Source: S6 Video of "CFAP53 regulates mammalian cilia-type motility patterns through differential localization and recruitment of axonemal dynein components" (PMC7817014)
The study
The authors study the coiled-coil protein CFAP53 in mice. They make knockout mice lacking exon 2 or exons 2 to 8 of the Cfap53 gene, and examine what the protein does in different kinds of motile cilia (in the embryonic node, trachea and brain ventricles) and in sperm, using high-speed imaging, immunostaining, electron microscopy and biochemistry.

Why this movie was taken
It is part of the basic description of the knockout mice. It shows sperm from a Cfap53-/- male; a companion movie shows sperm from a Cfap53+/+ male for comparison. It is a single grey-scale panel with no colour label or fluorescent marker described; the exact optical contrast method is not stated. Images were recorded at 200 frames per second (5 ms per frame) and the movie plays at 20 frames per second, ten times slower than real time. The file has 250 frames, 342 by 331 pixels. No clock or scale bar is visible in the first and last frames, and the scale is not stated.

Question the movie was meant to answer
What is the motility of sperm from a male without CFAP53?

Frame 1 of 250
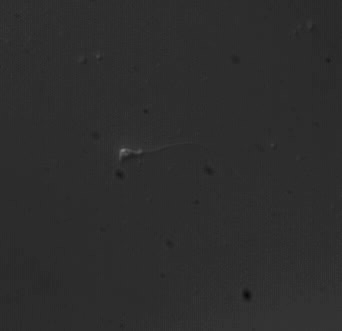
The system is a single mouse sperm, a cell built to drive its own swimming. Its hooked head carries the nucleus. The flagellum behind it normally has a mitochondria-wrapped midpiece and a long principal piece, with a 9+2 microtubule axoneme running through both. In normal sperm, dynein arms burn ATP to slide neighbouring doublets. Because the doublets are anchored at the base and the dyneins are switched on and off across the axoneme, sliding becomes bends that travel toward the tip and push the cell forward. CFAP53 is a coiled-coil protein that work on other motile cilia links to the axoneme and its dynein machinery, so this knockout sperm tests whether the flagellum can be built and powered without it.

At this instant the cell lies alone, with an angular head, a thicker stretch ending in a small swelling, and a thin tail held in one shallow curve. The thicker stretch is probably neck and midpiece, and the swelling could be a retained cytoplasmic droplet or a local defect. The tail looks short relative to the head, which may mean poor assembly, but its faint end could simply leave focus. A shallow curve fits either a paralysed flagellum or one caught mid-beat; only later frames can separate these.

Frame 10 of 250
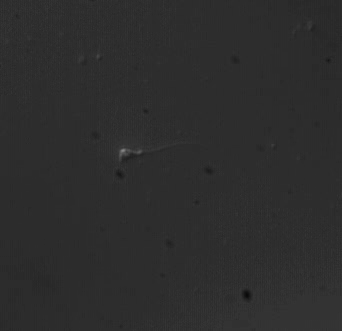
The flagellum made no detectable bend over these 45 ms: its shallow curve keeps the same shape, and the head and the swelling behind it shift sideways together by only about 1% of a head length. Mouse sperm in other studies typically beat at roughly 5 to 15 times a second, so this interval covers about a quarter to two-thirds of a normal cycle. A bend travelling toward the tip should have reshaped the tail by now, and its reaction force should have swung a free head; in this study's wild-type companion movie, a swimming sperm moves its head through several head lengths in about the same time. The stillness therefore weakens the idea of a flagellum caught mid-beat and favours one that is not generating travelling bends, although a slow beat or a pause between beats remains possible.

The cause could be dyneins that are missing or inactive, or sliding that is not converted into bending, and a dead cell would look the same. The faintest distal tail comes and goes only at the level of image noise, so its motion cannot be judged.

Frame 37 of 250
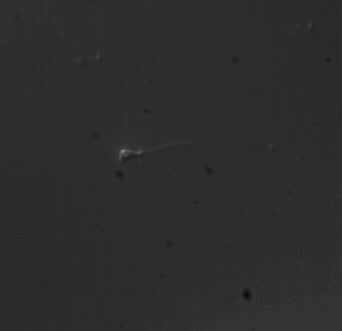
The flagellum still produces no travelling bend. Over another 135 ms the tail keeps nearly the same shallow curve, and the slight flattening of its faint outer part is too close to the noise to count as a beat. The 180 ms watched so far would hold roughly one to nearly three cycles at the beat rates typical of normal mouse sperm, so a flagellum merely caught between strokes is now unlikely, though very slow or intermittent beating is not excluded.

The head and the swelling move together sideways by about 3% of a head length, too little to notice by eye, without moving along the cell's axis. Small bright particles nearby shift further and in unrelated directions, as Brownian motion would move them. The head is therefore not firmly stuck to the glass. Its slow swing is probably thermal, although a very weak active movement would look similar. The failure probably lies in generating or coordinating dynein-driven sliding, but one nearly motionless cell cannot separate that from ATP loss or death.

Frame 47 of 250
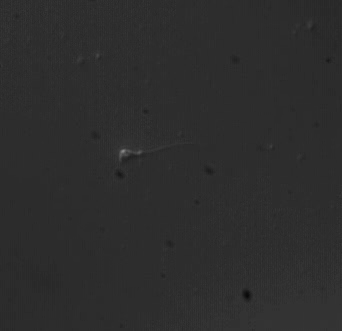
The flagellum stays inactive over these further 50 ms. Its shallow curve neither travels toward the tip nor reverses, no brief twitch appears and relaxes in between, and the head and the swelling behind it hold their positions. The small differences along the faint outer tail are no larger than the noise.

The 230 ms watched so far would span about one to three and a half beats at typical mouse sperm rates, so the case against ordinary beating grows a little stronger. A tail that keeps one gentle curve this long is probably resting in a passive shape set by its own elasticity, perhaps with some contact with the glass, rather than being driven by alternating dynein activity on opposite sides of the axoneme. A rare, slow beat remains possible, and the stillness alone does not show whether dyneins are absent, present but inactive, or short of ATP.

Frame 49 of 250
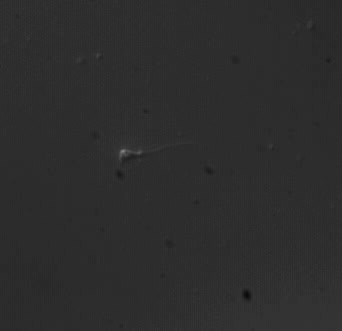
The sperm's flagellum remains motionless, with the same shallow curve and no shift of the head or of the swelling behind it. These 10 ms cover only about 5 to 15% of a beat at typical mouse sperm rates, so they add little to the case against slow or rare beating.

They do bear on a different possibility. Some cilia and sperm with axonemal defects in other studies quiver stiffly and fast instead of bending fully, and three consecutive images 5 ms apart show no such tremor in the visible part of the tail. Any dynein activity left here is therefore probably too weak or too poorly coordinated to bend the tail detectably, although a tremor smaller than the image noise, or one confined to the faint tip, would be missed.

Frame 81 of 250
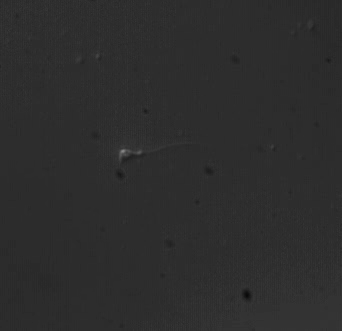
The sperm still makes no stroke. Over another 160 ms the visible flagellum keeps its shallow curve, with no bend forming near the midpiece or moving outward, and the head and the swelling stay in place. The slight differences in the outer tail's arch and in how far it can be followed do not build in one direction, so they do not count as bending.

The 400 ms watched so far would hold about two to six beats at typical mouse sperm rates, which makes even a beat slowed to half the usual rate hard to reconcile with this cell.

Stillness does not by itself mean the axoneme is locked. Mammalian flagella are stiffened by outer dense fibres and a fibrous sheath, so an unpowered tail would probably hold its shape against the Brownian forces that jostle small particles. Dyneins locked in rigor and dyneins that are detached or absent could therefore look alike here.

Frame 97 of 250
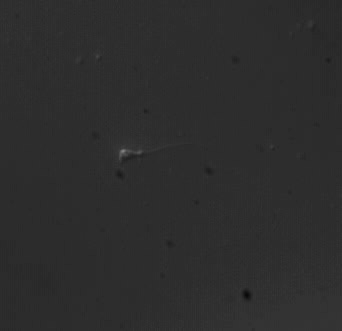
The sperm stays immotile. Over these 80 ms the visible flagellum keeps its shallow curve, while the head and the swelling behind it hold their places. The most distal stretch fades again, but the part that remains visible follows the same path, so this is loss of contrast rather than a bend or a shortening tail.

The tail also keeps this shape at each moment checked, 10 to 15 ms apart. A normal beat, lasting roughly 65 to 200 ms, could not have completed a stroke and returned unnoticed between them. The 480 ms watched so far would hold about two to seven such beats. This strengthens the case for a flagellum that is not generating bends, probably because dynein-driven sliding is absent or ineffective, but it does not separate a CFAP53-dependent motor defect from a dead or ATP-depleted cell.

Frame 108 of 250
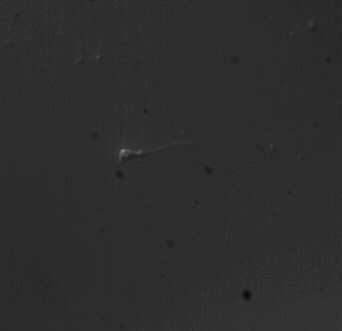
The sperm remains immotile: over these 55 ms its flagellum forms no bend, and the head and the swelling behind it do not rock or advance. The faint outer tail can be followed slightly farther again, along the same gentle arch. This supports the earlier reading that its fading was a loss of contrast, and it means that the visible end is not a reliable measure of flagellar length. The tail may therefore be less short than it first looked.

The roughly 535 ms watched so far would hold about three to eight beats at typical mouse sperm rates. The cell has built at least a recognisable head and a thin flagellum, so the visible failure is in movement rather than a complete absence of a tail. Whether the axoneme inside is intact, and whether its dyneins are present, cannot be seen here.

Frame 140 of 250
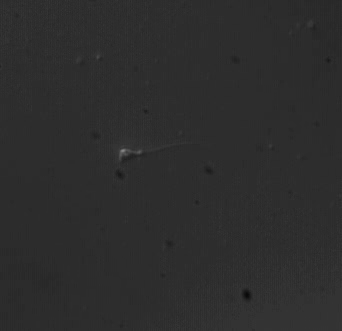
The sperm remains immotile over another 160 ms: its flagellum starts no bend near the midpiece and passes none outward. The roughly 695 ms watched so far would hold about three to ten beats at typical mouse sperm rates, so only very rare or very slow beating remains plausible. The head end does make a tiny quick swing, about 3 to 4% of a head length within some 35 ms, and does not swing straight back. The swelling and inner tail go with it by smaller amounts, so the cell turns slightly as a stiff piece rather than bending. This is probably a thermal jolt; a brief weak pull by dynein cannot be excluded, but it is not a stroke.

The surrounding fluid gives a separate clue. A beating tail, even one whose tip is too faint to see, should push nearby fluid back and forth. The particles beside and beyond the outer tail end up slightly toward the head's side, but those farther away do not share this shift, and none shows a clear to-and-fro rhythm. This fits Brownian motion better than a common drift, and makes strong hidden beating at the tip less likely.

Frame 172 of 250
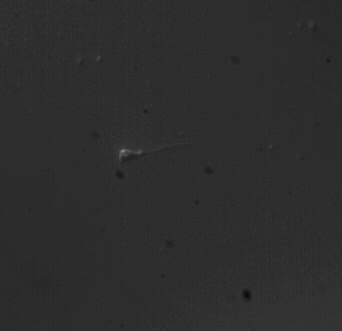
The sperm stays immotile for another 160 ms. No bend starts near the midpiece or travels outward, and the head end drifts sideways by less than 2% of a head length. The outermost visible tail may dip slightly, but it is too faint there to call a movement. The roughly 855 ms watched so far would hold about four to thirteen beats at typical mouse sperm rates, so this flagellum is probably producing no effective dynein-driven bending at all.

The small particles shift in different directions, again as Brownian jostling would move them, with no to-and-fro motion to suggest a hidden beat at the tip. The sperm's own wobble is now informative about attachment. It is greatest at the head, fades along the tail and is almost absent along the cell's axis, whereas a free, unpowered cell should also diffuse lengthwise. The outer tail is therefore probably held, perhaps on the glass, while the head end is left free to sway.

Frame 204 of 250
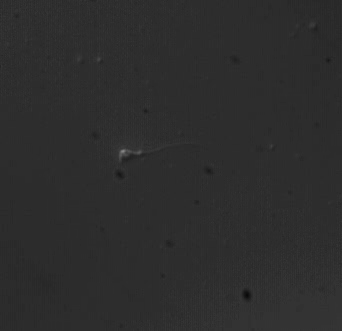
The sperm remains immotile over another 160 ms. Its flagellum starts no bend and the cell does not advance; the head end only continues its slow sideways wobble, by about 2% of a head length. The faint outer tail can be followed a little farther than its brightest part at frame 172, and it turns down along much the same path as the faint dip seen then. That dip was therefore probably part of the tail's resting shape rather than a movement.

The cell has now been watched for just over one second, which would hold about five to fifteen beats at typical mouse sperm rates. In other studies, normal mouse sperm commonly swim on the order of 100 µm per second, close to their own length, so a free, working cell should have clearly moved. The small particles still make only slight, uncoordinated shifts, with no sign of fluid driven by a hidden tip beat. Flagellar paralysis fits best, though one cell cannot rule out death or ATP loss.

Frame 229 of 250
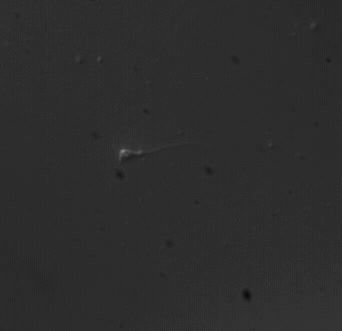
The sperm remains immotile over another 125 ms: its flagellum starts no bend and the cell does not advance. The outer tail keeps its path and can be followed about as far as before, while the head end sways by only 2 to 3% of a head length. About 1.14 s has now passed, time for roughly six to seventeen beats at typical mouse sperm rates. The small particles still shift slightly and without coordination, as expected from Brownian motion rather than flow from a hidden beat.

My first reading of the thick stretch as neck and midpiece needs a limit: it spans only about one head length, whereas a normal mouse midpiece is about two and a half. The swelling therefore probably lies within the proximal midpiece rather than at its end, as a retained droplet or misassembled material, unless the rest of the midpiece is simply too faint to distinguish. Malformed mitochondrial sheaths have been reported in sperm of another CFAP53 knockout (PMC8195676). A structural defect may thus accompany the paralysis, but the axoneme cannot be resolved here.

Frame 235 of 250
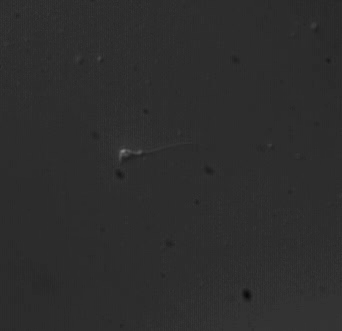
The sperm remains immotile. Its flagellum starts no bend over these 30 ms, and the head and the swelling behind it hold their places. The outer tail keeps its gentle arch.

The interval covers only about 15 to 45% of a beat at typical mouse sperm rates, so it adds little about slow beating. It does extend the test for a stiff, fast quiver: through seven consecutive images 5 ms apart, the visible tail shows no back-and-forth displacement, which argues against a sizeable vibration at roughly 30 to 100 Hz. Dynein activity in this flagellum is therefore probably absent, or too weak or uncoordinated to bend it visibly. Movement below the image noise or at the unseen tip could still be missed, and death or ATP loss remains possible.

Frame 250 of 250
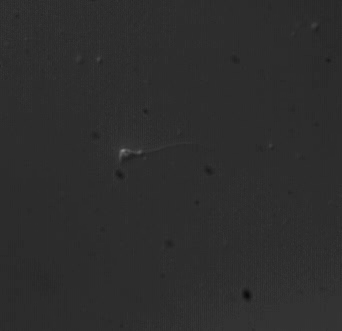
The sperm ends the recording immotile: over the last 75 ms its flagellum starts no bend and the cell does not advance, while the head end sways sideways by about 3% of a head length. The whole 1.25 s would hold about six to nineteen beats at typical mouse sperm rates, and no stroke was seen. The sway never exceeded about one-fifteenth of a head length, faded toward the outer tail and wandered without a regular rhythm, as thermal motion of a stiff cell held by its tail would. For this cell without CFAP53, the flagellum is effectively paralysed, probably because dynein-driven sliding is absent or cannot be turned into bends.

The faint outer tail again shows its gentle downturn, as at frame 204, supporting a fixed resting shape. Even so, the visible tail spans only about five head lengths, against roughly fourteen in normal mouse sperm. I played down a short tail at frame 108, but it remains a real possibility: another CFAP53 knockout left sperm with short, coiled or absent flagella (PMC8195676). An unseen tip could still account for the difference. Vitality tests, more cells and electron microscopy would be needed to separate a motor or assembly defect from death or ATP loss.

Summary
A mouse sperm normally swims because dyneins burn ATP to slide the doublet microtubules of its axoneme, and basal anchoring and switching of dynein activity turn that sliding into bends that travel toward the tail tip. The single Cfap53-/- sperm here has a head, a thicker stretch ending in a small swelling, and a thin flagellum, but it made no stroke. From 0 to about 1.25 s (frames 1 to 250), no bend formed or travelled along the visible tail, and the cell did not advance. That time would hold roughly 6 to 19 beats at rates typical of normal mouse sperm. The visible tail showed no fast quiver either. The only movement was a slow, irregular sideways wobble of the head end, at most about one-fifteenth of a head length. It faded toward the outer tail and was almost absent along the cell's axis, so it was probably thermal sway of a stiff cell held by its outer tail. The faint outer tail varied only in how far it could be followed, and nearby particles made small, uncoordinated shifts, with no sign of flow from a hidden beat. The tail probably held a passive shape because dynein-driven sliding was absent or ineffective.

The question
This sperm, from a male without CFAP53, was immotile: it neither beat nor swam. Frames 1, 47, 108, 204 and 250 show the same tail curve and, to the eye, the same head position across 1.25 s, and following every frame reveals no missed stroke. In the wild-type companion movie, by contrast, a sperm bends strongly, swings its head through several head lengths within about 50 ms and swims. A second wild-type sperm in that movie lies nearly still, however, so one motionless cell is not proof of a genetic defect. The movie answers clearly for the visible part of this cell, but only partly for sperm from such males. It shows one cell, briefly, with a tail tip too faint to judge and no test of viability or ATP, so it cannot by itself show that CFAP53 loss caused the paralysis or by what mechanism.

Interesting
1. The visible flagellum spans only about five head lengths, against roughly fourteen normally; a wild-type sperm in the companion movie can be followed for more than fifteen of its own. This could mean failed elongation or breakage, and it would fit the short, coiled or absent flagella of another CFAP53 knockout (PMC8195676). Confidence is low to moderate, because the tip may be out of focus and contrast here is lower. Measure many sperm stained for acetylated tubulin, and compare testicular with epididymal cells.

2. The swelling lies about one head length behind the head, closer than a normal midpiece end. It could be a retained cytoplasmic droplet or misassembled mitochondria and outer dense fibres; malformed mitochondrial sheaths are reported without CFAP53 (PMC8195676). Its presence is fairly certain, its identity is not. Mitochondrial dye, outer dense fibre staining and electron microscopy would tell.

3. The tail keeps a gentle curve without a beat or quiver while the head end wobbles slightly. The stiffness could mean missing dyneins, inactive dyneins or an axoneme locked in rigor, and the wobble could be thermal or a trace of weak dynein activity. Confidence is high for the lack of beating and low for the cause. Viability dye comes first, then the wobble of killed sperm as a thermal baseline, demembranated sperm given ATP, dynein staining, and measurement of passive bending stiffness.

